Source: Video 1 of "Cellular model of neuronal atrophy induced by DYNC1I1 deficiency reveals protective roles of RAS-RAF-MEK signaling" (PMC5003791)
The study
The authors culture primary rat hippocampal neurons, knock down DYNC1I1, a neuron-specific intermediate chain of the motor protein dynein, and ask how this affects dendrites and their mitochondria, and which signalling pathways matter.

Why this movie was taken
It is the control for the mitochondrial motility experiment; a companion movie shows a knockdown neuron. The neuron was co-transfected at day 6 in vitro with DsRed-mito, which labels mitochondria red, and a control vector without the knockdown shRNA. It was filmed live five days later (day 11) on a laser-scanning confocal microscope (motility imaging was done at 37°C). Single panel; one frame every 5 s, 200 frames, printed clock 0 to 995 s. Scale bar 10 µm. The paper analyses the mitochondria in dendrites.

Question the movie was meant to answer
How do mitochondria in the dendrites of a control neuron behave over time; do they move or stay in place, and in what manner?

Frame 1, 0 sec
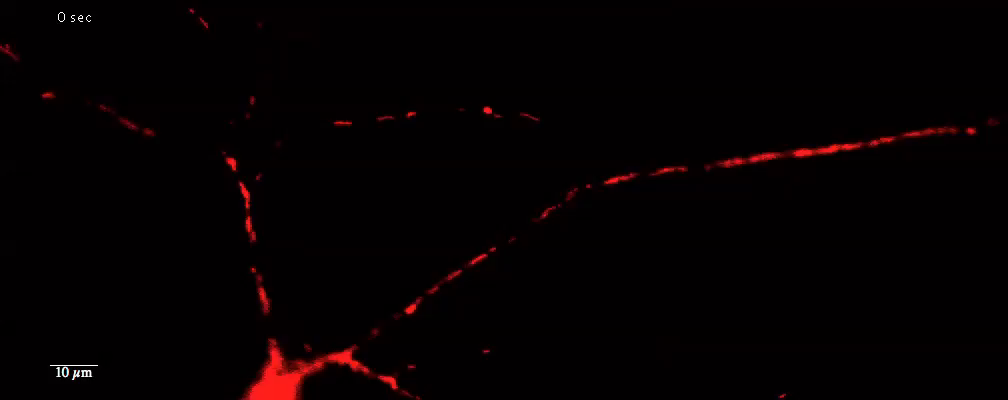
This young hippocampal neuron, eleven days in culture, is still building its dendrites, and each branch depends on mitochondria for local ATP and calcium buffering. From other work, kinesins and dynein pull mitochondria along microtubules through Miro and TRAK adaptors. Because dendritic microtubules run in both orientations, dynein can carry cargo either toward or away from the soma. Pauses and anchoring oppose this traffic, and in mature dendrites most mitochondria sit still at any moment. This control neuron should keep its DYNC1I1, so the recording sets the baseline for how much movement occurs with dynein intact.

DsRed-mito shows mitochondria packed so densely in the cell body that they merge into one mass, partly through saturation. Beyond it, the organelles line up in single file along the processes as separate rods and dots, mostly one to several micrometres long, with unoccupied stretches between them. The far part of the longest process is more crowded, its mitochondria forming a nearly continuous chain. The neurites are thus well stocked far from the soma. Thin, sparsely filled segments farther away may be axon or out-of-focus branches; the marker cannot tell. One frame cannot show motion, but the gaps and isolated mitochondria give landmarks for detecting it.

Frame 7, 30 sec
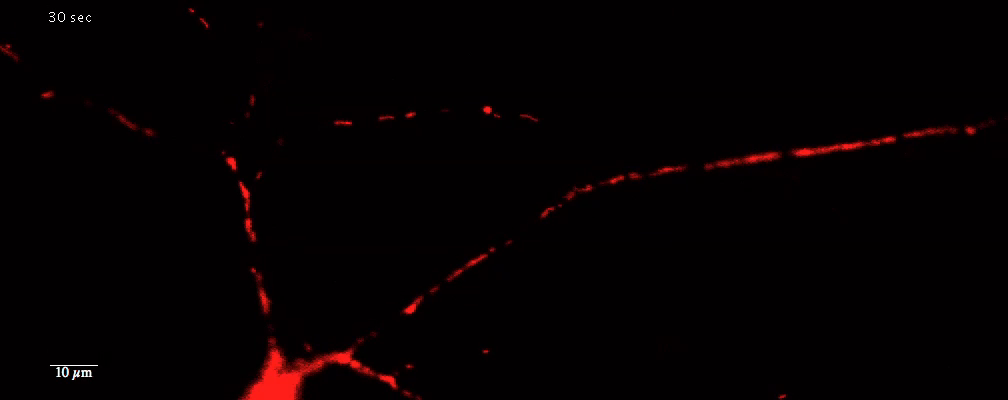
Most mitochondria in this neuron hold position while a minority shift, as expected where anchoring outweighs motor-driven traffic. Along the dendrite rising from the soma, nearly every rod and dot still sits where it was, as do most of those in the sparsely filled thin process. One faint mitochondrion there is an exception: it moves about 3 µm toward the end nearer the rising dendrite in 15 s, roughly 0.2 µm/s, then pauses in an open stretch.

In the longest process, signal just beyond the bend thins while the bend itself fills, consistent with a mitochondrion moving about 4 to 5 µm toward the soma in a quick burst and then pausing beside a resident dot. With mixed microtubule polarity, direction alone cannot say whether dynein or a kinesin is pulling.

Farther out, the dense chain opens a distinct gap within about 15 s, and it persists. Neighbouring mitochondria may have slid apart, or a dim one between them moved away. Fission or a focus change could look the same, because the organelles overlap here.

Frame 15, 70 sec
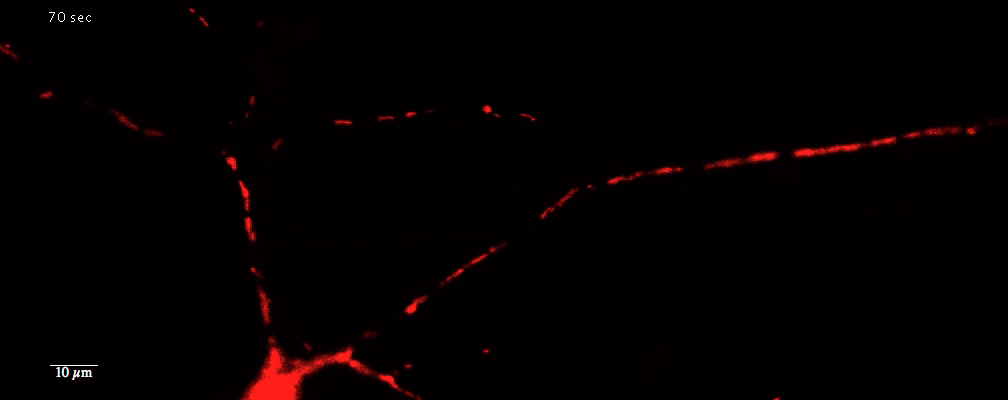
Individual mitochondria are now moving in both directions while most of the population stays docked. The clearest traveller is a small mitochondrion beside the upper part of the dendrite rising from the soma. It runs outward about 7 to 8 µm in 40 s, averaging near 0.2 µm/s and fastest between 35 and 45 s, then nears a fainter spot. Steady, one-way progress like this indicates motor-driven transport rather than jitter. The marker cannot tell whether its thin branch is dendritic or axonal, so the motor remains open.

In the longest process, a dot creeps toward the soma and joins the tail of a larger mitochondrion by about 50 s. Nearer the soma, two faint dots close into one elongated signal as the inner one moves outward. Both could be docking or fusion; the label cannot separate them.

Mitochondria at the bend keep regrouping, consolidating on the soma side. The distal gap persists, which makes a brief focus fluctuation less likely.

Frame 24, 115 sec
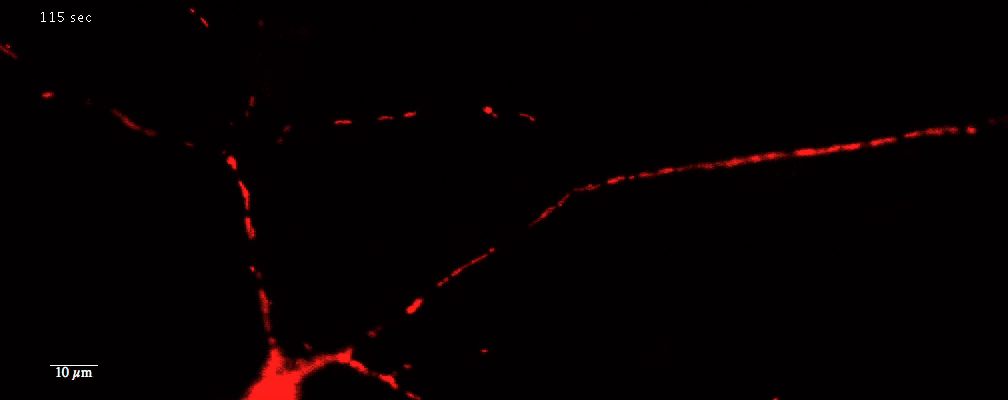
Mitochondria now break away from larger neighbours and travel, while the bigger rods mostly stay docked. In the longest process, a dim, elongated mitochondrion draws out of the outer end of a string between soma and bend and pulls clear of it at about 80 s. It crosses the empty stretch steadily outward at about 0.2 µm/s, and its tip reaches the string on the soma side of the bend by 110 s. That sustained, one-way run indicates motor transport, although microtubule polarity here is unknown. It may be a separate organelle uncovered as it left, or a fragment released by fission. Meanwhile a bright piece nearer the soma slides about 4 µm inward along its string, so neighbours a short way apart move in opposite directions.

Beyond the bend, a short piece separates from one rod and joins the next one out. The distal gap that opened early dimly refills, so it reflected changing spacing rather than lasting separation.

In the opposite thin neurite, a small mitochondrion leaves a rod's end and advances several micrometres toward the soma-connected dendrite. Traffic thus redistributes mitochondria locally around a largely stationary population.

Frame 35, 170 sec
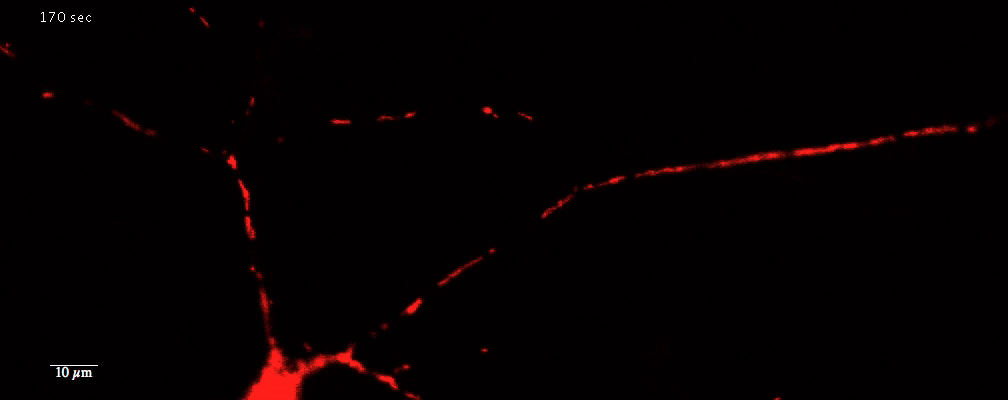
Mitochondria are running, stopping beside resident ones and sometimes leaving again, so pausing shapes their distribution as much as motor speed. In the thin upper neurite, a small mitochondrion leaves the zone near the branch point and travels away from the soma-connected dendrite, about 8 to 9 µm in 45 s (0.2 µm/s). It reaches a resident rod by 170 s; overlap and fusion look alike here. It is probably the earlier traveller, resuming after a pause. In the opposite neurite, the inward-moving mitochondrion covers another 3 µm by about 135 s, then stops just short of the dendrite.

At the bend, the trailing tail draws outward by 125 s and the group then holds. Just beyond, small pieces pass outward between neighbouring rods, repeatedly opening and closing gaps.

Nearer the soma, the elongated signal resolves again into two faint dots as the outer one moves outward, favouring temporary contact over stable fusion, though fusion followed by fission remains possible.

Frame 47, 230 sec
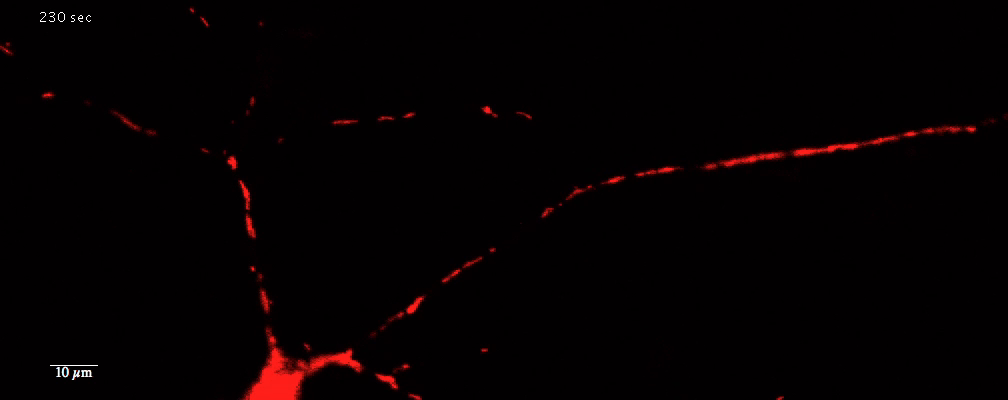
Mitochondria in the longest process are mostly shuttling between neighbours over a few micrometres, while the upper part of the dendrite rising from the soma barely changes. Anchoring still dominates. In the thin upper neurite, the extra bright signal that arrived with the traveller shifts along the resident rod and protrudes from its far end by about 215 s. The traveller is therefore probably passing beside the resident rather than staying docked or fused. This rod is the first of the isolated-looking row, so that row belongs to the same neurite.

Beyond the bend, dim signal between two mitochondrial strings clears from about 200 s, leaving a gap near 4 µm by 230 s. The organelles flanking it hold position, so a weakly labelled mitochondrion probably left or merged with one of them, rather than the whole chain sliding. At the bend, signal shifts outward by 220 to 230 s, leaving small dots on the soma side.

Closer to the soma, the faint dots spread outward and line up against a large mitochondrion, while a small piece leaves the next string and approaches it from the other side. Opposite travel converging on one resident suggests local, bidirectional exchange; contact and fusion remain indistinguishable.

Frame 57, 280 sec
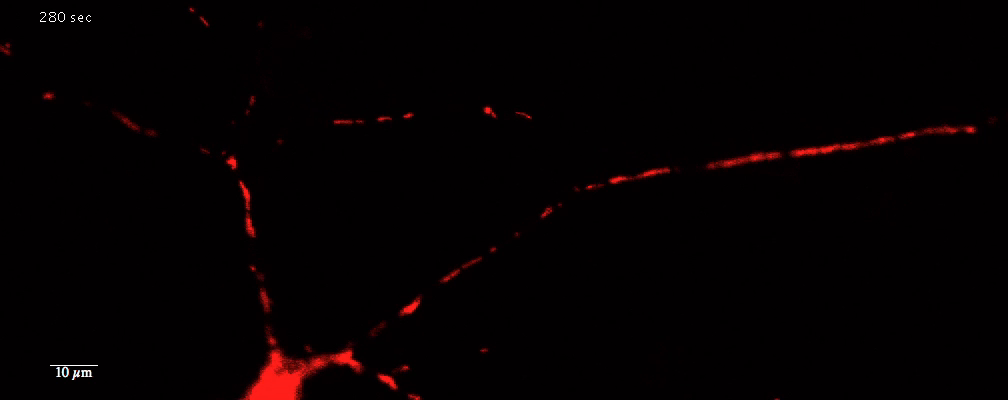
Outward traffic now dominates in the longest process, and again it is small pieces parting from resident mitochondria. At the bend, the group holds until about 245 s. Its outer portion then moves outward and meets the next rod by 255 s, the trailing edge advancing 4 to 5 µm in 25 s (nearly 0.2 µm/s). A small dot stays behind as the rod pulls away. A fission event, or a separate organelle uncovered by the departure, would look the same. By 280 s the gap to the following rod has nearly closed too.

On the soma side of the bend, a faint mitochondrion leaves the outer end of a string around 250 s and travels about 6 µm. It stops by 270 s in an empty stretch, so halting does not require a resident mitochondrion; perhaps its motors disengaged or it was anchored locally.

In the thin upper neurite, a small mitochondrion creeps clear of the far end of the resident rod and is separate by about 260 s. It is probably the earlier traveller continuing outward, though a fragment released by fission would look the same.

The gap beyond the bend persists at 5 to 6 µm, and the upper dendrite rising from the soma stays essentially unchanged.

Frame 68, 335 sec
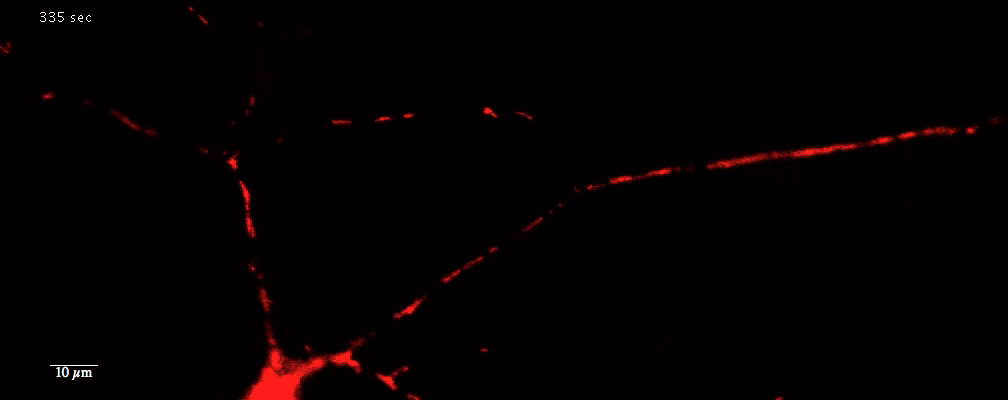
Net movement between soma and bend now turns inward, so this stretch carries traffic both ways within minutes. The mitochondrion just on the soma side of the bend holds until about 300 s, then slides toward the soma. Its inner end advances about 4 µm by 335 s and its outer end follows by about 3 µm, leaving small dots behind, so it travels mainly as a whole while stretching slightly. The faint mitochondrion that had parked nearby reverses: after 315 s it runs about 6 µm back in 15 s and rejoins the string it came from. Reversal within one organelle's path suggests a switch in the engaged motor or in microtubule track; neither is visible.

Nearest the soma, a dim mitochondrion shifts inward and the large one puts out a tail the same way, which may be a second organelle starting to leave.

In the thin upper neurite, the small mitochondrion that left the resident rod crosses the gap and overlaps the next one by about 315 s. In the distal chain, the narrow gap between two long rods dimly fills from about 310 s, while faint pieces enter the gap beyond the bend without lastingly bridging it. The rising dendrite remains largely docked.

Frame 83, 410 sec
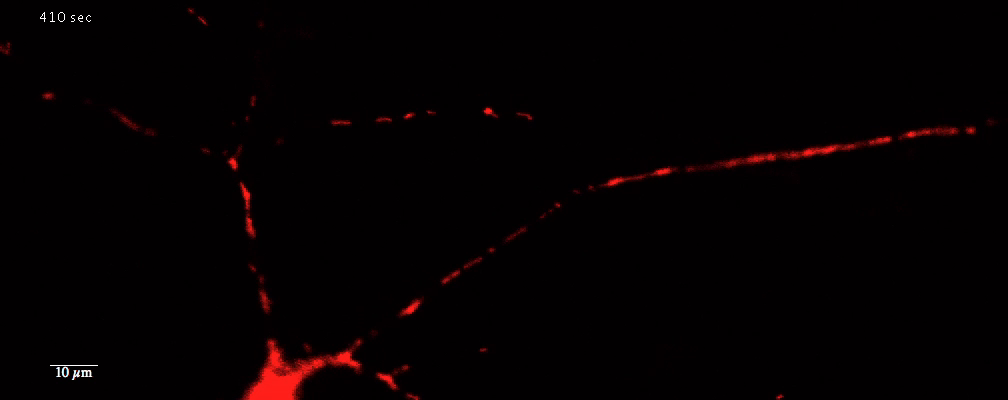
Longer runs now appear in both directions. Nearest the soma, the tail of the large mitochondrion separates and runs about 9 µm inward to the dots near the soma by 400 s (0.16 µm/s). In the longest process a small mitochondrion leaves the dot outside the next string at about 355 s and travels outward about 15 µm in 55 s (0.28 µm/s). It overlaps the slowly moving rod, emerges beyond it and reaches the dots near the bend by 410 s. That rod meanwhile advances 4 µm toward the soma at only 0.05 µm/s, so opposite traffic shares one process.

Even the rising dendrite carries a faint runner. It crosses an open gap outward at about 340 to 355 s, and a similar piece comes back at 370 to 385 s, both near 0.3 µm/s. Dim signal at the dendrite's base draws back toward the soma from about 385 s, and a mitochondrion at the branch point extends into a side branch. The larger rods stay docked.

In the thin neurite, a small mitochondrion, probably the traveller, leaves the second of two residents at about 390 s and pauses after 3 to 4 µm. Beyond the bend, dim signal crosses most of the gap by 400 to 410 s.

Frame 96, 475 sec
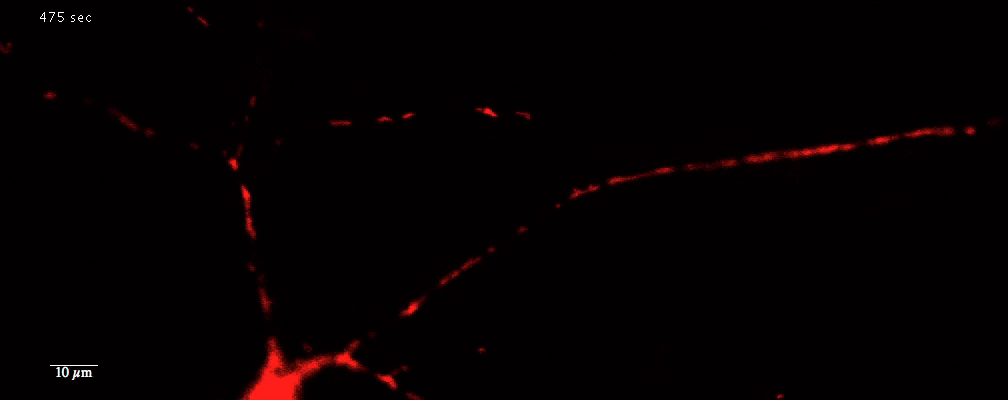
Mitochondria resume travelling after pauses, so a stop here need not mean permanent docking. In the thin neurite, the small mitochondrion that had halted in the gap sets off again after about 420 s. It advances roughly 11 µm, with another brief pause, and reaches the next bright mitochondrion by 475 s. If one organelle made every run along this neurite, it has covered about 53 µm since 30 s, passing several residents at a net 0.12 µm/s. Overlap with each resident leaves its identity probable rather than certain. In the opposite neurite, the small one stopped short of the dendrite backs away about 3 µm between 440 and 455 s.

In the longest process, small dots near the bend shift outward and gather by 455 s. Meanwhile the rod nearer the soma splits. Its inner part runs inward past the parked dot and into the next string, about 10 µm by 475 s at nearly 0.2 µm/s, while its outer part stays as a dot. Fission or two overlapping organelles parting would look the same.

Beyond the bend, the bridge proves temporary: the gap reopens to about 4 µm by 430 s, then dimly refills by 470 s as signal extends outward from the facing rod. The larger rods of the rising dendrite stay docked.

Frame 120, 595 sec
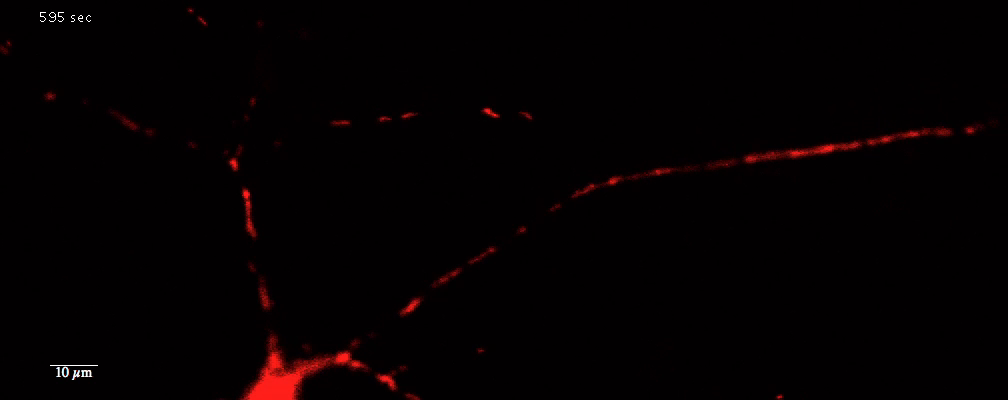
The mitochondria keep up exchanges without changing the neuron's overall layout, so ten minutes in, control traffic is still active. At the bend, a small mitochondrion peels off the soma side at about 500 s and runs about 11 µm inward, reaching the next parked dot by 545 s (0.25 µm/s). The dot brightens as they overlap. From about 565 s a small piece continues inward from the dot to the next string, so this stop was probably a brief halt or a handover rather than docking.

Closer to the soma, the string outside the large bright mitochondrion draws its inner end about 2 µm inward from about 545 s. By 595 s it has parted into two rods, the outer reaching the dot that had sat ahead of it. Opposing pulls and fission, or two overlapping organelles sliding apart, would look the same.

At the base of the rising dendrite, a dim mitochondrion leaves the soma and runs outward about 6 to 7 µm between 485 and 520 s, joining the first rod, while the rods themselves remain docked. Beyond the bend, the recurrent gap is clear around 535 s and narrows dimly by 575 to 595 s. In the thin neurite, the recent arrival cannot be told from its bright partner, and the pair stays put.

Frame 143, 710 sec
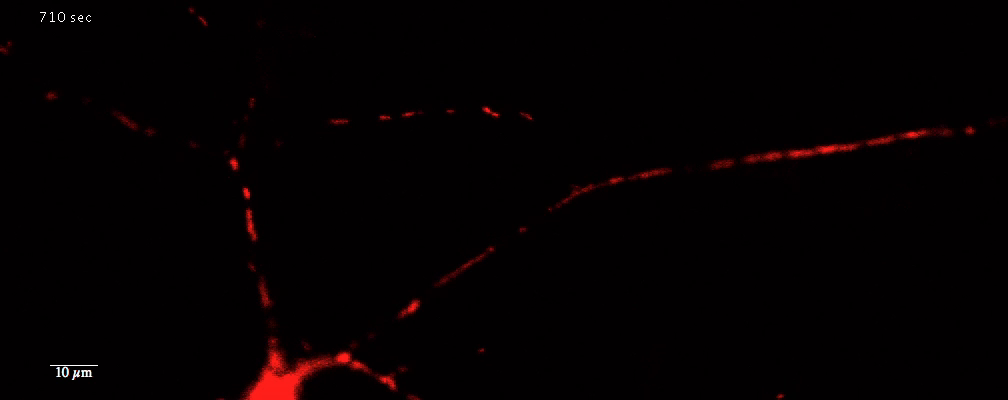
Reversal is now visible in the thin neurite, so an arrival there need not be final. A small mitochondrion emerges beside the bright one by 635 s and backs along the earlier route, about 6 µm by 710 s, slowing from 690 s. It is probably the recent arrival, favouring docking over stable fusion, though a fragment released by fission would look the same. A fainter piece leaves the resident at the other side of this gap after 670 s and creeps toward it.

The longest process also carries faster, fainter cargo. One small mitochondrion runs outward from the dot near the rejoined string to the bend, about 16 µm between 630 and 670 s (0.4 µm/s), passing another parked dot on the way. Nearest the soma, another runs outward about 11 µm to the large mitochondrion by 645 s.

Between soma and bend, the two rods reunite by about 605 s, so their separation was temporary. Beyond the bend, dim signal clears by 675 s, widening the recurrent gap to about 8 µm. In the rising dendrite, the end of one rod parts as a separate piece from about 665 s, and the mitochondrion at the branch point separates and drifts up a side branch, so docked organelles still adjust.

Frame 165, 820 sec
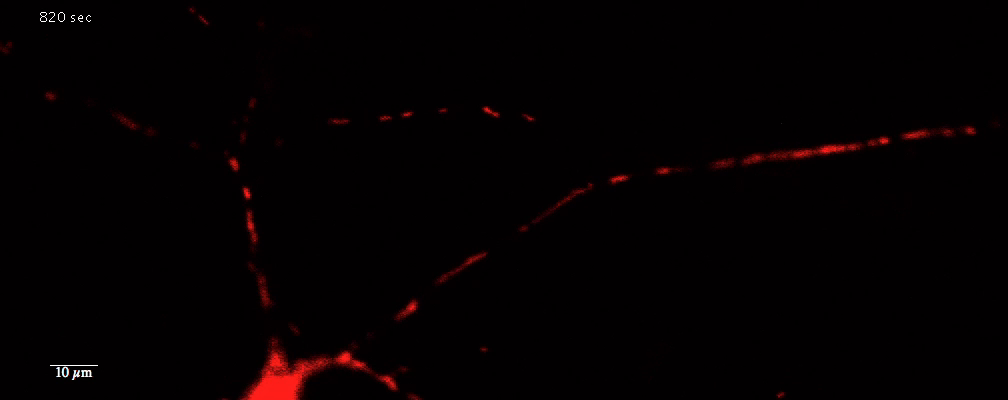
The mitochondria at the bend now feed soma-ward again, so this site remains a transfer point. The string there is already advancing at the start of this interval, takes in the dots in front of it by 730 s, and its inner end gains about 5 µm as a thinning streak, nearly meeting the parked dot by 820 s. A gap of 3 to 4 µm opens behind it. At about 0.05 µm/s, this suggests dragging or frequent pauses.

Small mitochondria run the same way several times faster. One appears to pass inward through the bend at about 740 to 775 s, and a faint piece leaves the parked dot around 780 s and reaches the next string by 810 s, near 0.3 µm/s. Slow and fast movement therefore share one process.

The rods beyond the bend separate as the dim signal between them clears, while the outer one sends a thin tail outward and narrows the recurrent gap. In the thin neurite, the reversing mitochondrion gains under 2 µm, nearly stalled, and the fainter piece coming the other way meets it by 800 s. Near the soma, a small one shifts about 4 to 5 µm beside the largely docked rising dendrite, mostly between 750 and 780 s.

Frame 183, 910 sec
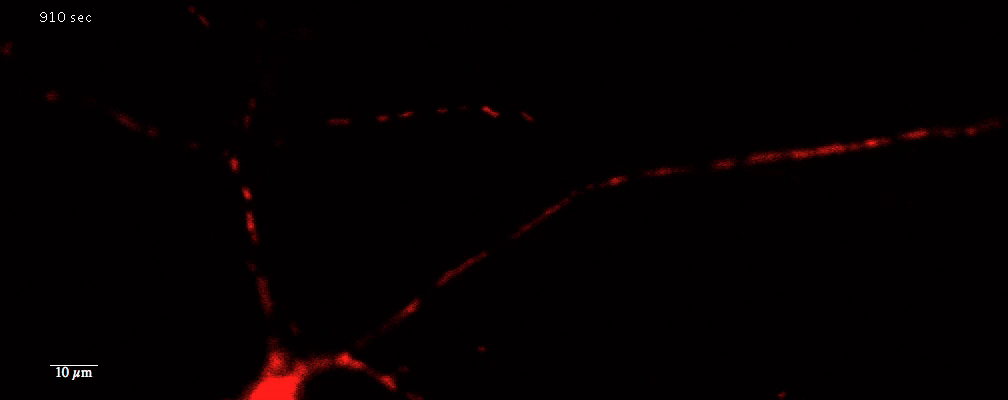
Soma-ward movement in the longest process now combines slow elongation with one sustained run. A small bright spot moves inward through the streak from about 835 s and leaves it through the parked dot by 905 s, about 13 to 14 µm at 0.2 µm/s. It heads on into the empty stretch. The streak itself merges with the parked dot as its outer end withdraws about 5 µm, leaving small pieces behind, so part of its shortening may be the runner's departure. Nearest the soma, the large mitochondrion extends an inward tail about 3 to 4 µm while its bright outer end dims. By 910 s, faint signal nearly links it to the small pieces near the soma. At roughly 0.04 µm/s, motors probably pull one end against anchoring, although a weakly labelled mitochondrion sliding out would look similar.

Farther out, the rod facing the recurrent gap lengthens, and a bright mitochondrion slides inward about 2.5 µm within the distal chain.

In the thin neurite, the reversing mitochondrion has stalled, and a faint piece appears on its far side and creeps outward, probably the one that met it, having passed. The mitochondrion in the side branch drifts farther from the branch point and meets the next resident by 880 s, while most of the rising dendrite stays docked.

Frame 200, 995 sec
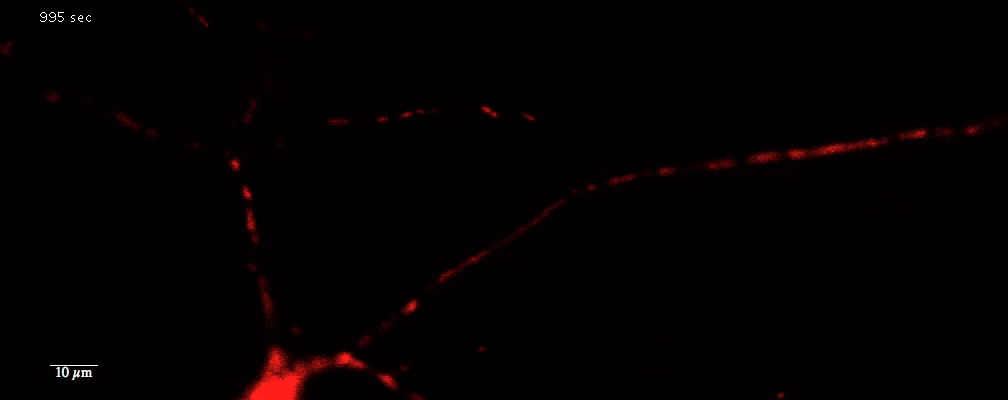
Transport stays active to the end of the recording, and pauses still give way to renewed runs. In the thin neurite, the stalled mitochondrion resumes its return, covering about 4 to 5 µm, mostly after 970 s. It closes on the resident rod that the traveller left near 390 s, so the stall was a pause. The fainter piece also reverses, from about 920 s, and follows it.

In the longest process, the small mitochondrion that left the streak crosses the open stretch and reaches the next string by 930 s, having covered about 21 µm in all. The streak then thins and spreads inward behind it, bridging about 6 to 7 µm by 980 s. Nearest the soma, the inward tail parts from the large mitochondrion by about 950 s and resolves into small pieces while the parent stays docked. Fission, or a weakly labelled neighbour sliding away, fits better than stretching alone. The recurrent gap beyond the bend dimly refills too.

The larger rods of the rising dendrite remain docked. Over 995 s, this control neuron therefore keeps most mitochondria in place, while a minority move intermittently in both directions. Many trips are short, but some cover 10 to 20 µm, and one probable journey reaches about 53 µm. The label identifies neither the motors nor true fusion.

